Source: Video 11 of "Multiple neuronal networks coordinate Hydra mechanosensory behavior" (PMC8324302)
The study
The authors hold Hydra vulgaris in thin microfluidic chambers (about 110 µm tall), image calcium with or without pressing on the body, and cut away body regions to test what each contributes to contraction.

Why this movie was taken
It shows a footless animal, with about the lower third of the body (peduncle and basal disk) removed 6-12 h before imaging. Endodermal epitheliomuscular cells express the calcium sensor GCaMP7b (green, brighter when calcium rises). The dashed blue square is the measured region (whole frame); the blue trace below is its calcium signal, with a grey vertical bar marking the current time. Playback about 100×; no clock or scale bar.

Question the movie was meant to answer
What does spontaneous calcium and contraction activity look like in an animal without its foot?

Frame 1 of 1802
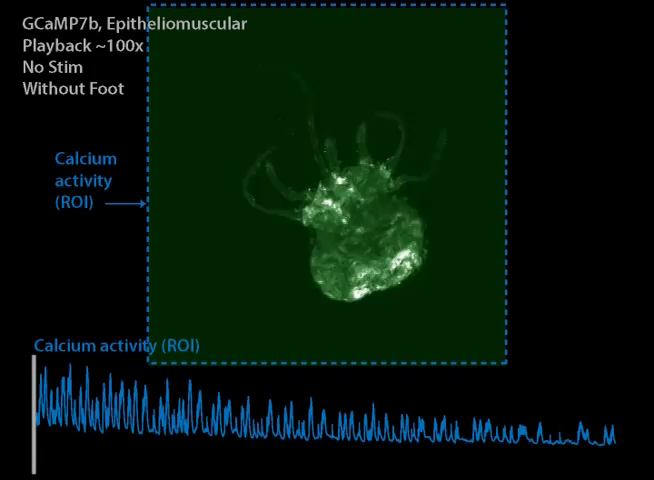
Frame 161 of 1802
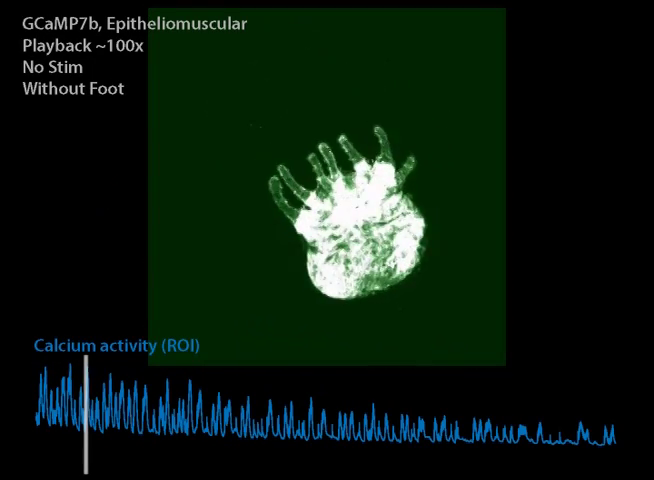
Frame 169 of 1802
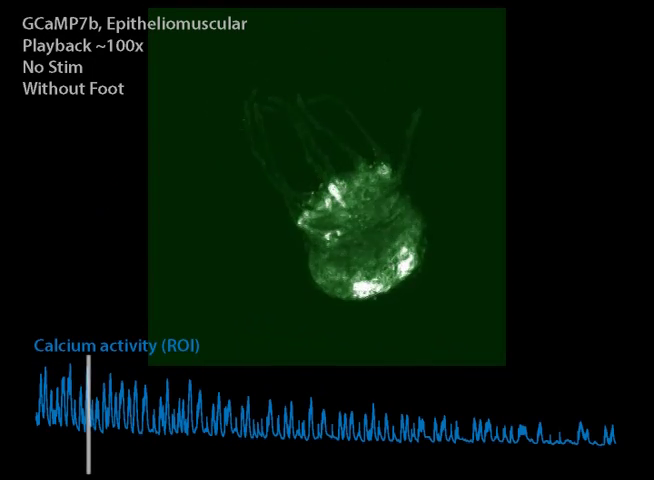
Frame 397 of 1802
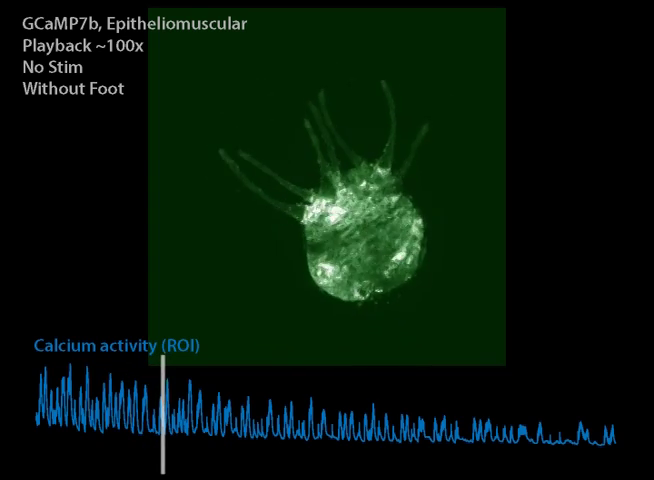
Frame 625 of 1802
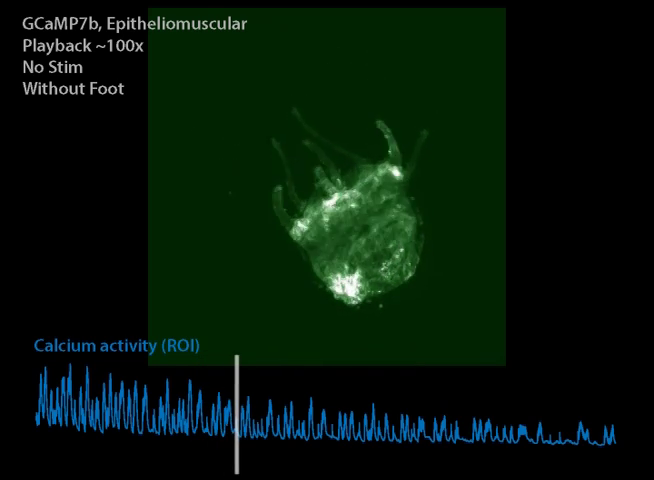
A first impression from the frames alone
The flank that stays abnormally bright early overlaps the flank that later stops responding. Seen: a crescent along one aboral flank is bright between events at 1, 52, 169, 206 and 258. The late dim wedge at 1361, 1689 and 1698 lies mainly on that same flank, while the opposite aboral margin still joins partly. Inference: the order may be causal, with lasting wound-related calcium elevation first and uncoupling or refractoriness later. Established in other tissues: high cell calcium can close gap junctions and seal off injured cells. The notes treat the bright patch and the block separately; their shared location is not explained.

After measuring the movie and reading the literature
Cut end glows first, then stops responding
In three of five cut Hydra, tissue on the side of the cut end that was brighter at rest early in the recording later dropped out of the whole-body calcium flashes, most likely because the wounded end was slowly deteriorating, though no test of the cause was made.

No test of cause was possible: viability, coupling and puncture controls do not exist for these animals. What can be checked is place, order and repeat.

When this footless Hydra contracts early on, the inner muscle sheet lights up to the cut end (frame 161). By frame 1361 a wedge at that end stays dark while the rest fires, and does not fill in over the next frames.

The first reader said the wedge lies on the flank that glowed between events. That holds. The right and tip-right rim began at roughly two to three times mid-column brightness and already responded at about half strength; at the tip its response then fell below a tenth. Of early-bright pixels 51% ended silent, against 9% of others; inside the rim, 63% against 25%. In body-outline coordinates the link remains (rim r=-0.77; 2% of shifted profiles do as well).

Of five other movies, a second footless animal and a headless one develop a silent zone, so 3 of 5 cut animals. In the headless animal it is at the other, cut end, judged from body shape. The bright-then-silent overlap is there in both but only suggestive (-0.62 and -0.67, each 6% of the null), and a lab-frame version had the wrong sign in the second footless animal. The whole animal shows little change. The bisected animal also shows none, despite its long wound, with only five usable events, so I do not extend the claim beyond transverse cuts. The body-column piece could not be scored.

Does high calcium cause the silence? The evidence leans against a simple version. Brightness does not predict when a pixel fails, and bright tentacle bases keep responding. Deterioration of the cut end, with brightness and silence both its signs, is the simpler account; the authors say this strain dissociates in the chamber and cut animals are worst.

Whether the silent cells are alive is open. Twenty-six small local flashes occur in the silent core between body events, but only two lie more than 6 px inside it, against 45 in an equal mid-column block. So border cells can still raise calcium, while the deep core may be dead or emptied of indicator. In the other two animals the zone dims strongly.

Uncoupling of injured cells is long known, and Hydra wounds of both kinds show apoptosis. The source plots whole-frame event rates, intervals and durations, which hide a shrinking responding area. Useful tests: dye coupling and viability stain across the border, a puncture wound in an intact animal, and low-light imaging.

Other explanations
1. Calcium-triggered gap-junction closure (the first reader's causal reading), as a contributor: about 20%. For: order and overlap; known chemistry elsewhere; local flashes in the silent zone. Against: r=-0.09 for failure time; bright tentacle bases stay responsive; flashes become rare away from the zone's border: 26 in the whole core, 13 deeper than 3 px, 2 deeper than 6 px, 1 deeper than 9 px, against 45 in an equal mid-column block. Some may come from the overlapping other body wall.

2. Dead or indicator-depleted cells, for part of the zone: about 45%, chiefly V10 (rest to 11.6, control 41.9) and V13 (17 against 61), and now plausible for the deep core of V11 too. Against in V11: rest 30 against 40, and the border flashes.

3. Bleaching or display: under 5%. Mid-column rest does not fall (37 to 40), and bleaching alone should not cut rise over rest tenfold. The display scaling is unknown, so fluorescence ratios are not absolute.

4. Folded or thick wound tissue making the early brightness: about 20%. V10 has a visible fold. Does not explain lost events. Rotation unlikely in the main movie.

5. Loss of peduncle neurons: about 5%. The aboral end fires early in the same footless animals; V13 fails at the other end.

6. Conduction delay: about 2%. Wedge does not fill over frames 1361-1369 or 1689-1709; every 4th frame sampled.

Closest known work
Nearest opened: PMC7014422 (passages), a review of healing-over: cells uncouple from damaged neighbours through calcium gating (Engelmann 1877 onward). Same proposed principle; left as new is only the spatial map in living Hydra, without proof of the mechanism.
PMC8324302 (opened): same movies; reports dissociation in this strain, not the pattern.
PMC8049744 (opened, passages): Hydra amputation gives apoptosis by 3 h at oral and aboral wounds; no calcium imaging in the passages returned.
PMC7452734 (opened, passages): Hydra muscle calcium imaging; animals not resected in the passages read.
Abstract only: PMC3629559 (wound calcium flash, Drosophila), PMC10598858 (calcium uncoupling of stressed astrocytes), PMC3882753 (innexin-2 in Hydra neurons).

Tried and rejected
Lab-frame rank correlation of early rest with late response: V10 +0.29, V13 -0.25, V4 +0.42, V14 +0.31, the wrong sign in V10. That animal moves and stretches, so the map was redone in outline-normalised coordinates with V11 as positive control: V11 -0.47, V10 -0.41, V13 -0.32, V4 -0.10, V14 -0.04 by pixel. The choice of coordinates therefore matters. Zone boxes in a check were placed after seeing the late silence, so they show the time course but do not test location. A threshold on event rise overstates early failure where rest is bright, so absolute level was also used. Per-pixel causal order was sought and not found. Flash counts with depth weakened the 'alive but isolated' reading. V17 was too disordered to score.

